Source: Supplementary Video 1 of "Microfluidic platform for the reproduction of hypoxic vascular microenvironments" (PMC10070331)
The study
The authors built a microfluidic device that controls oxygen level and medium flow together, and used it to follow collective migration and shape of human umbilical vein endothelial cells (HUVECs) in a confluent monolayer.

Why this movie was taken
It is one of four movies, one per condition (21% oxygen or a 3% oxygen gas supply, each with or without flow). By file order this is the 21% oxygen, no-flow condition; nothing in the frames confirms it. Phase contrast, single panel, no fluorescent marker. The cells are on the glass bottom of the media channel (500 µm wide, coated with Matrigel). From the stated device layout and widths, the collagen gel channel with PDMS supporting pillars is at left, the media channel in the middle, and a 150 µm PDMS wall then a gas channel at right. Images every 10 min for 6 h per the methods, matching 37 frames (the supplement says 5 h). Scale bar 100 µm.

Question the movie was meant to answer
How do the cells of the monolayer move over several hours in this condition?

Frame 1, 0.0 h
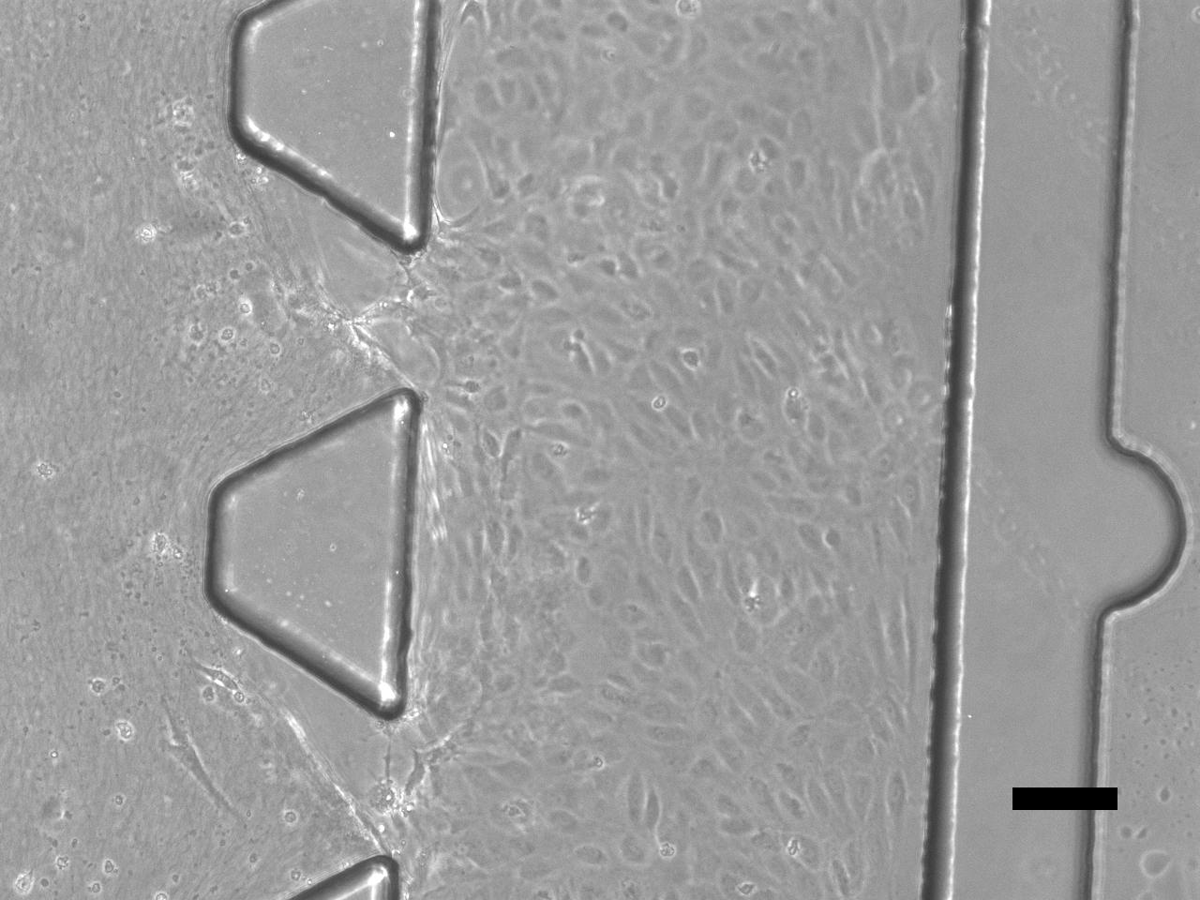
Human umbilical vein endothelial cells line the media channel as a monolayer, the sheet that in a vessel separates blood from tissue. In other work, VE-cadherin junctions tie such cells to their neighbours and link their stress fibres end to end (PMC2845098), while integrins grip the matrix (here Matrigel). A confluent sheet can therefore stay closed while its cells crawl, drag one another along and swap places. Flow normally gives endothelium a direction to align to, and low oxygen can loosen VE-cadherin junctions and speed migration (PMC8475594). This movie, probably 21% oxygen without flow, should show the motion the cells generate themselves, as the baseline for the other conditions.

At the start the sheet is essentially confluent: polygonal to short spindle cells abut one another with no obvious gap and no single shared orientation in the middle of the channel. Cells beside the gas-side wall and the pillar faces lie long and parallel to them, which suggests guidance by a boundary. A smooth, bright-rimmed oval beside the upper pillar is either a pocket without cells or one very thin cell. Between the pillars, cells stretch taut strands across the gel face, and a few elongated cells lie within the gel region, possibly early invasion. The scattered round, bright bodies could be dividing, dying or loosely attached cells; one frame cannot distinguish them, or show movement.

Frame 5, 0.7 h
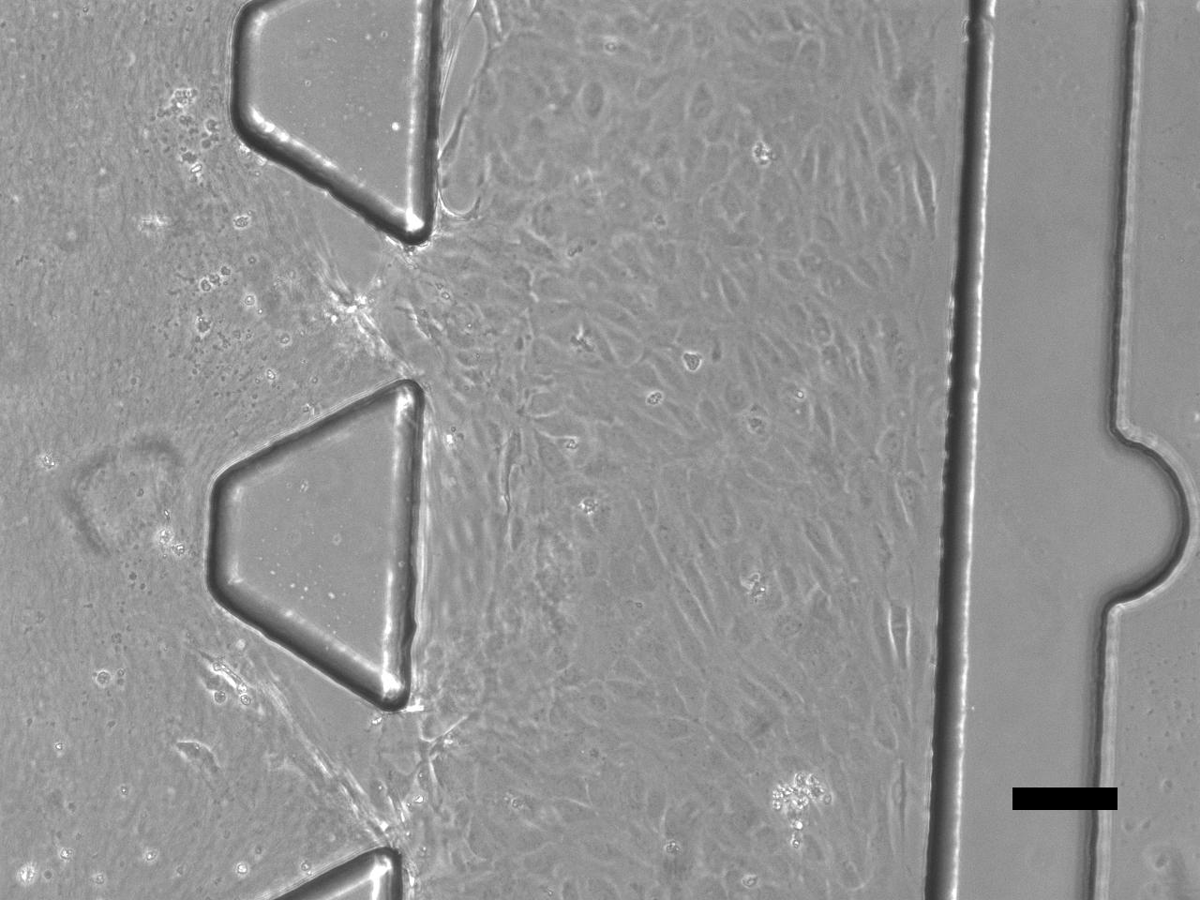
The monolayer stays closed but pulls and reshapes itself, mostly in place, with little net drift in mid-channel. Cells there look slimmer and more spindle-like, many lying obliquely, as expected if actomyosin tension is passed through their junctions; a slight focus shift probably exaggerates this. Cells within about 100 µm of the gas-side wall already slide along it together, averaging near 5 µm/h in the direction from the upper pillar toward the middle one. Two slender cells there brighten at their edges, and one shows a dark bar across its middle, a candidate metaphase plate.

Beside the upper pillar, the smooth oval at the tip persists and shrinks slightly, while a second smooth patch lengthens along the pillar face, separated from it by one taut strand. Both could be pockets where cells have let go, or very thin cells. In the gap below, the cells spanning the gel face draw their processes into a tighter, brighter knot, probably by contraction. A slender cell in the gel shortens to a compact body, so it is retracting rather than invading for now.

Several bright bodies persist almost in place, making debris or dead cells likelier than divisions. A granular clump appears fully formed within ten minutes, so it probably settled from the medium.

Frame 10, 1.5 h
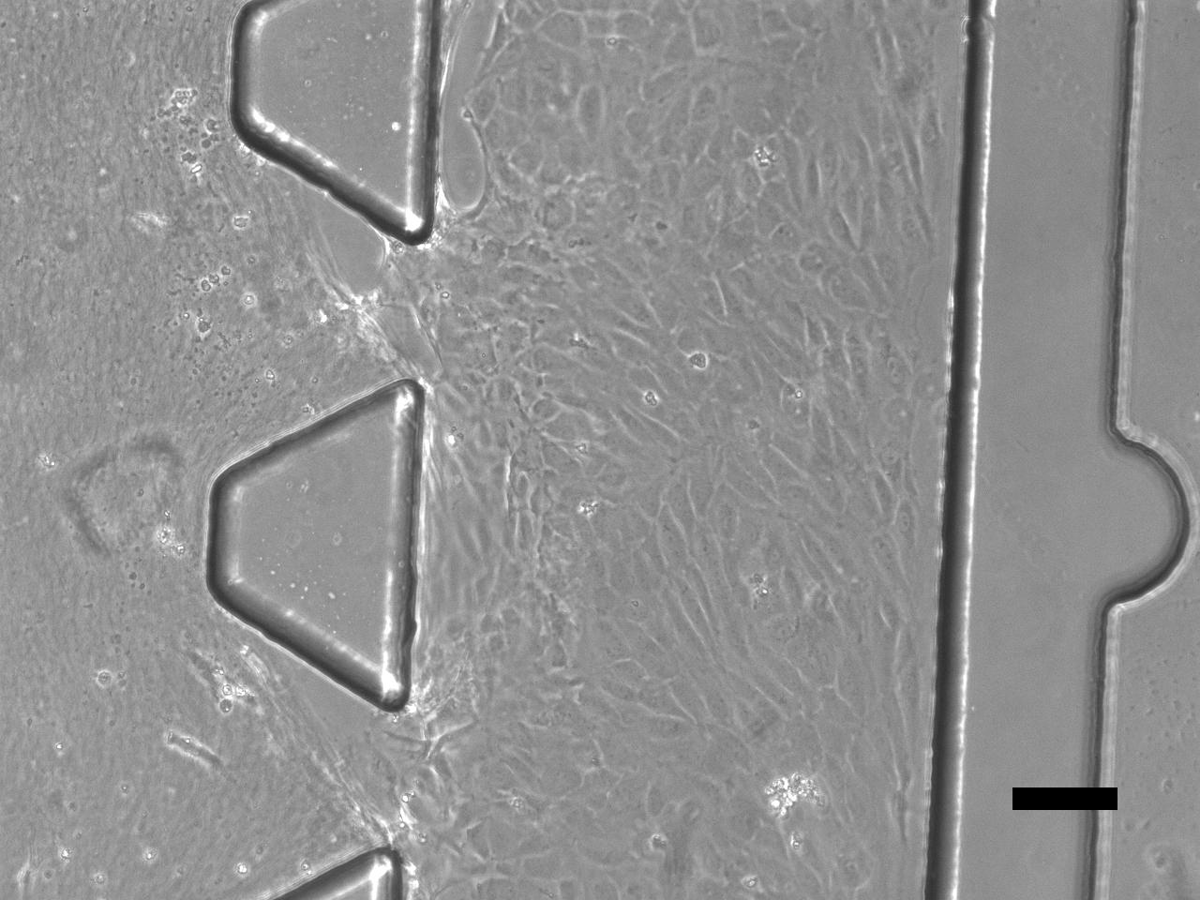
The endothelial sheet stays closed, and two of its cells divide beside the gas-side wall. One shortens into a bright lens with a dark bar across it at 0.8 h, a metaphase plate, then pinches into two joined daughters at 1.0 h that are flat again by 1.2 h. A second, farther along the wall, shows its bar at 0.7–0.8 h and two lobes at 1.0 h. The short cycle of rounding and respreading lets a confluent sheet add cells without opening. Around them the wall-side cells keep sliding along the wall at about 5 µm/h on average. Mid-channel neighbours lie side by side in small oblique streams with little net drift, so their forces seem to be coordinated only over short distances.

Beside the upper pillar, cells spread over part of the smooth patches until 1.3 h and the lower pocket shrinks. By 1.5 h a process has let go and recoiled to a bright beaded tip, and the lower pocket runs long and taut-rimmed up the pillar face: neighbours' tension has undone the closure. Cells at the gel face remain bunched, with smooth areas between taut strands. A compact cell in the gel lengthens into a straight rod, so its shape is changing again without clear advance.

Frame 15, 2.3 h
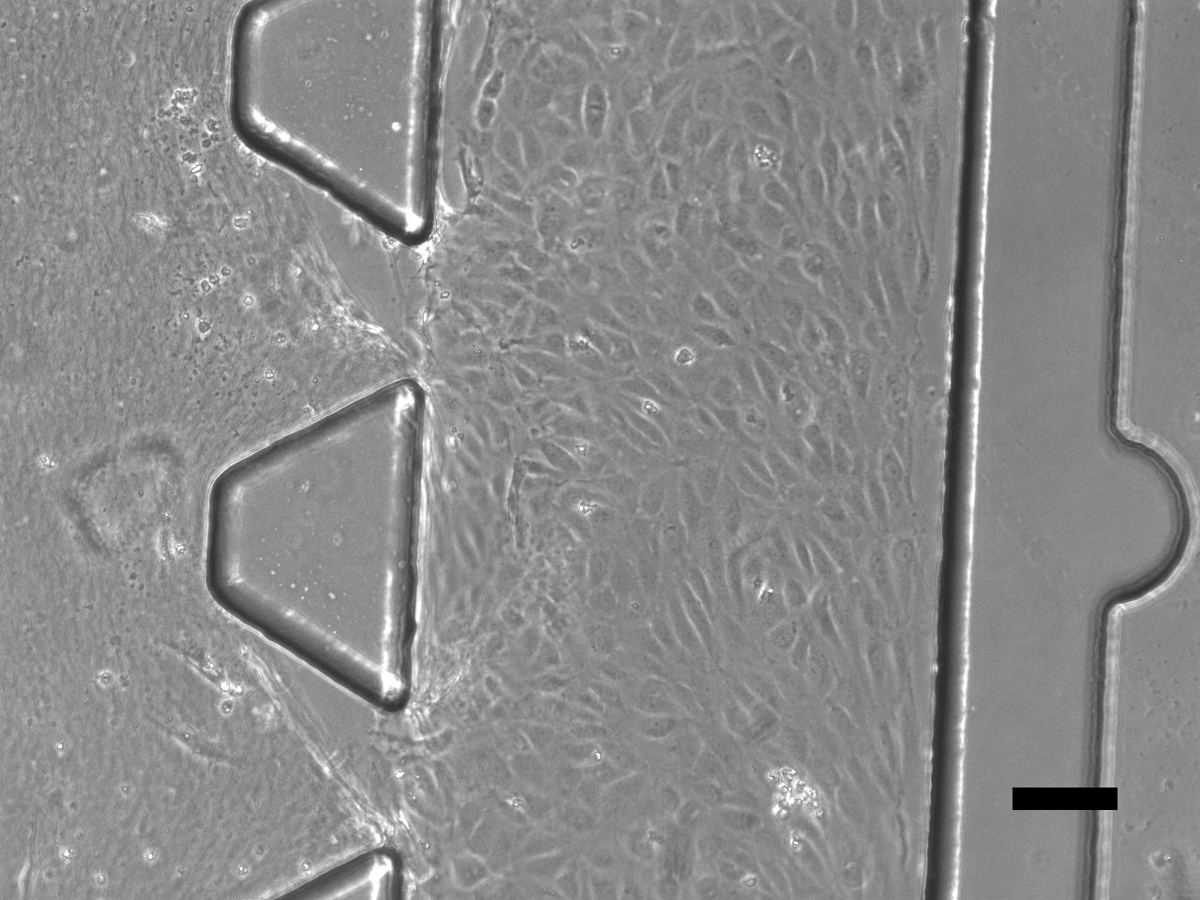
The sheet stays closed and its mid-channel cells move mainly by local shuffling, while the wall-side cells slide faster along the gas-side wall, about 8 µm/h on average. At the upper gel face, a taut cell bridging the two pillars thickens and brightens through 2.0 h, then shortens by 2.3 h to a small loop at the lower pillar's corner. This probably reflects actomyosin contraction overcoming its upper attachment, and it leaves a smoother area behind. Across the lower gap, the strands that have spanned it from the start brighten into a nearly unbroken band, so tension there is held rather than released.

Beside the upper pillar, the two smooth pockets merge into one long strip by 1.8 h, as expected once the strand between them had let go. By 2.3 h cells reach the pillar again and divide the strip into an upper pocket and a small lower one. Cells there evidently detach and re-cover the same ground.

Nearby, an oval cell shows a dark bar at 2.2 h and two joined daughters at 2.3 h: a division, although chromosomes are unlabelled. A second oval cell has a metaphase-like bar at 2.3 h. Mid-channel cells look plumper, but sharper focus may contribute. The gel's rod-shaped cell fades, through flattening or leaving focus.

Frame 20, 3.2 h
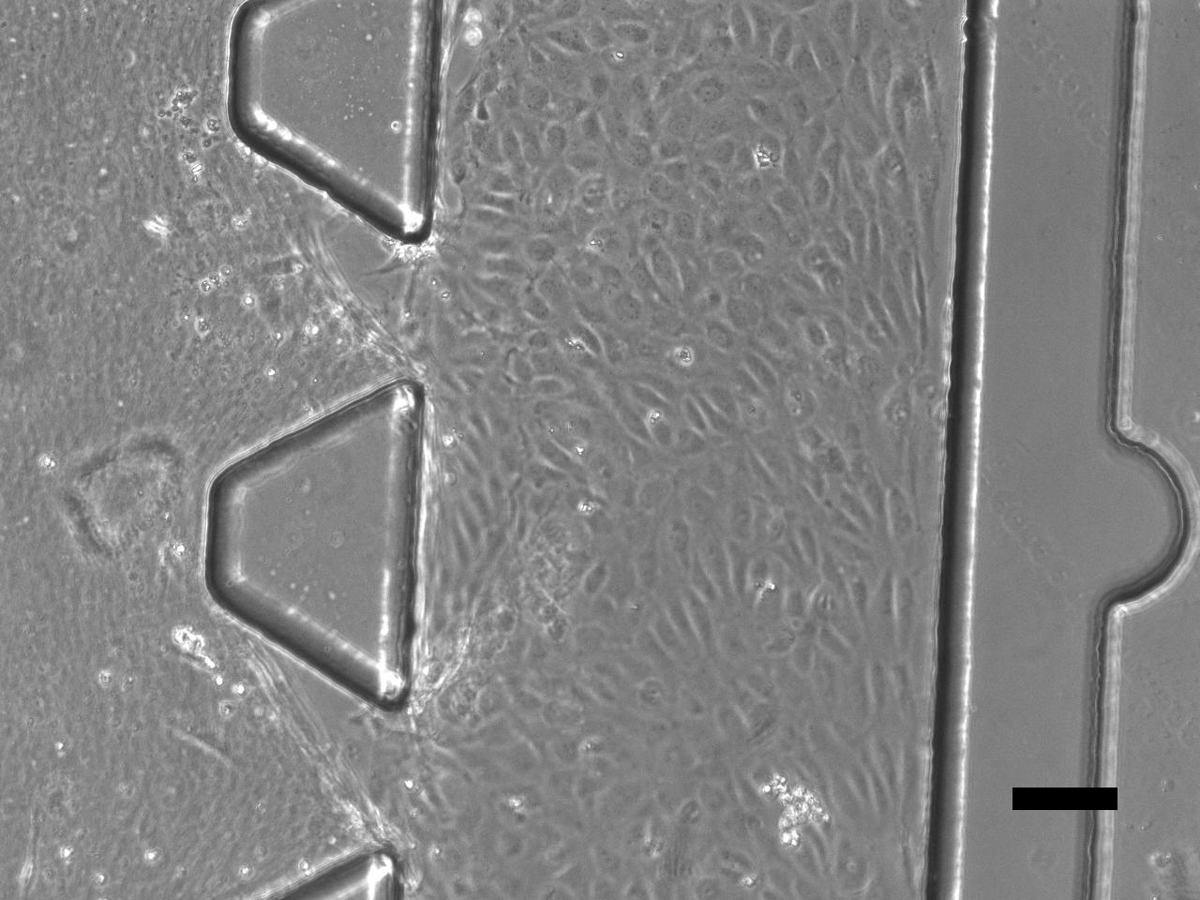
The monolayer stays closed while its cells divide, flatten and exchange position. The oval cell with the dark bar splits into two round daughters at 2.5 h, which lie dark and compact about 30 minutes later and look flatter again by 3.2 h. This is the fourth division seen so far. Bright bodies resting over mid-channel cells hardly move, in keeping with little net drift there, whereas the wall-side cells still slide along the gas-side wall at about 7–8 µm/h. A dark, pinched seam beside the middle pillar softens until it is no longer distinct, probably as neighbours respread and relax tension there.

At the gel face, a taut strand again spans the two upper pillars by 2.5 h, then thins and becomes incomplete by 3.2 h: cells there appear to extend, contract and release repeatedly. The oblique band behind it and the band across the lower gap both hold.

Below the middle pillar, an elongated structure in the gel gives way to a bright rounded cell at 3.0 h and an irregular, lumpy body at 3.2 h. This could be blebbing and early death, or strong contraction; lasting fragmentation would favour death.

Both smooth pockets beside the upper pillar persist. A blurred pair of bright bodies lies over the upper one at 3.2 h, where only a faint haze showed at 3.0 h. They are probably loose cells drifting above the sheet.

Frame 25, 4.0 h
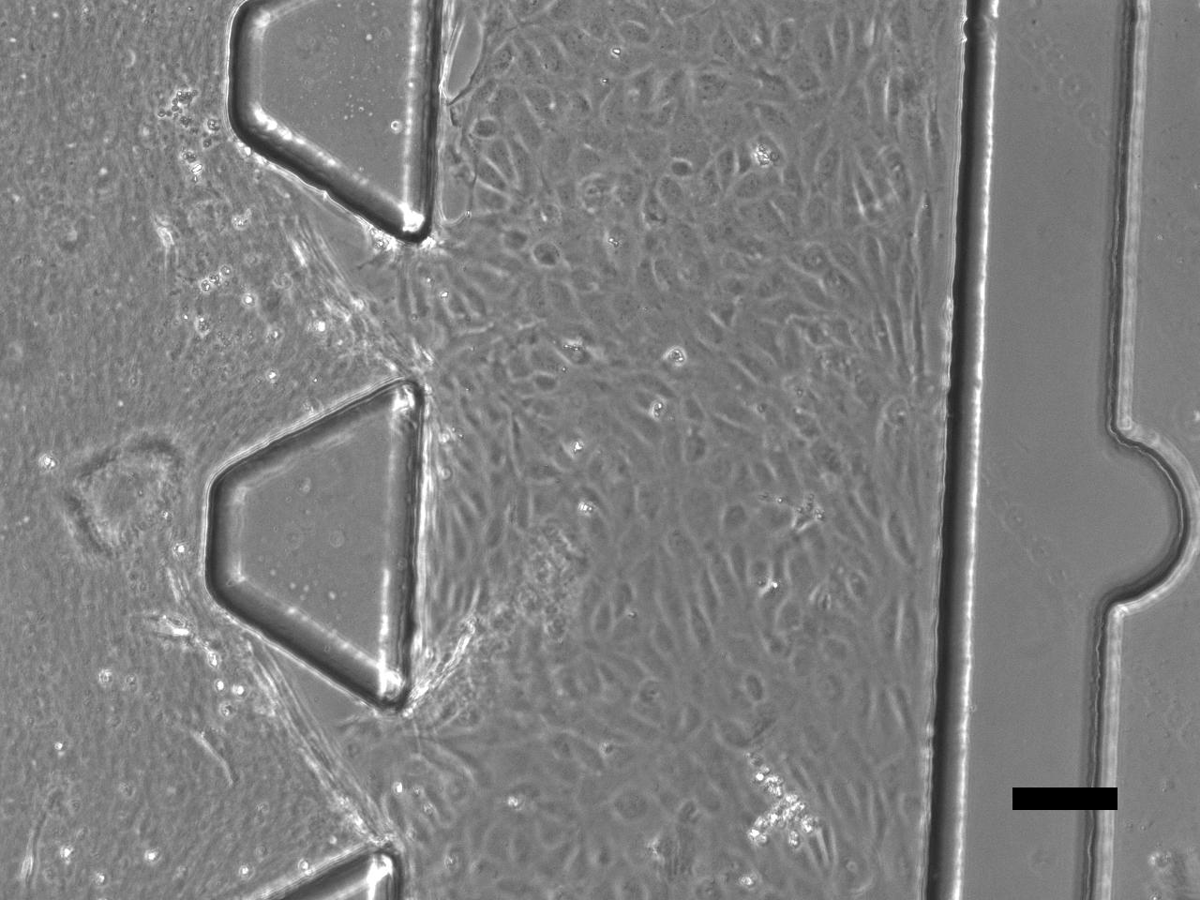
The monolayer's clearest directed movement is along the gas-side wall, where the cells together slide at about 7 µm/h. One slender cell, distinct from 3.5 h and lying parallel to the wall, outpaces them: its trailing tip advances at about 40 µm/h in the same direction, as if crawling along the boundary. Mid-channel, cells change shape and neighbours while most resting bright bodies barely shift.

Beside the upper pillar, the pair of bright bodies is gone by 3.3 h without leaving daughters. The two smooth pockets persist; the upper one gains a sharp, taut rim by 3.8 h, with dark, ragged cell borders below it, and the lower one enlarges. Neighbours are probably still pulling on this edge, though very thin cells could look the same.

In the gel below the middle pillar, the lumpy body lengthens again and by 4.0 h is an irregular, flatter cell with processes. Strong contraction followed by respreading now fits better than death. At the upper gap, the strands condense into brighter bundles, consistent with continued pulling.

Near the gas side, an angular bright body with beaded threads appears at 4.0 h where none was distinct at 3.8 h. This could be a cell abruptly pulling in, as in early apoptosis, or settled debris. The granular clump loosens and elongates, perhaps dragged apart by cells beneath.

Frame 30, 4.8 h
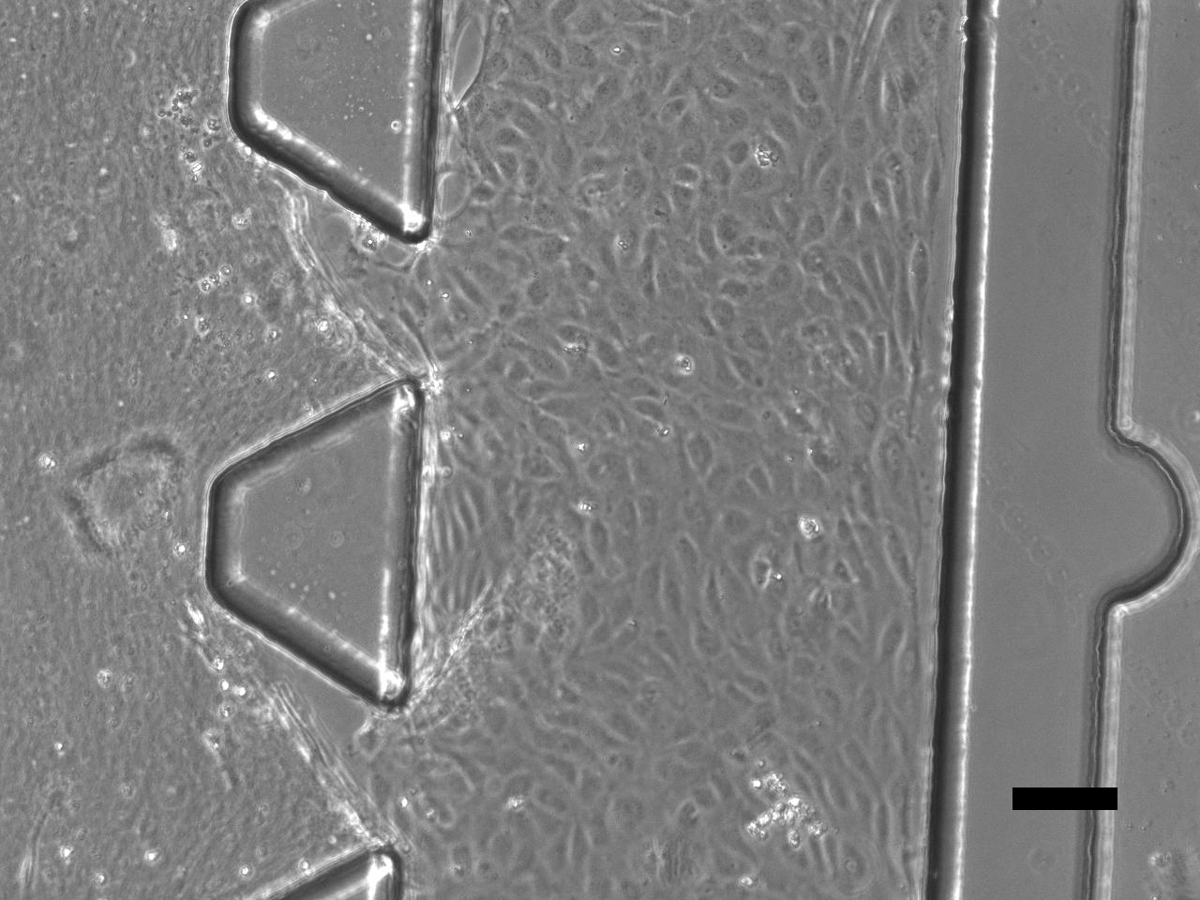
The endothelial cells at the pillar-side edge keep gathering their pull into cables. Across the upper gap, the oblique strands merge further into a continuous, slightly curved band between the two pillars, while the lower band, already continuous, stays bright. This fits actomyosin tension shared along joined cells, with the edge bowing between its anchors. The smooth area between the upper band and the upper pillar's tip is now partly occupied by the dark margins of a broad, thin cell around a small round body. Smooth ground here can therefore be very flat cell rather than a hole. The irregular cell in the gel by the lower gap shortens again, so it is cycling in shape rather than steadily invading.

Beside the upper pillar, both smooth pockets persist, the lower one near the tip included, and cells between them reach the pillar face by a narrow, bright attachment. The edge is neither closing nor clearly tearing.

Mid-channel, neighbours still shuffle with little net drift, while the wall-side cells slide at about 9 µm/h along the gas-side wall. Near that side, the angular body of 4.0 h becomes a round, granular ball by 4.2 h and then smooths. Retraction followed by blebbing fits a dying cell better than mitosis, since no plate or daughters appear; a settled clump remains possible.

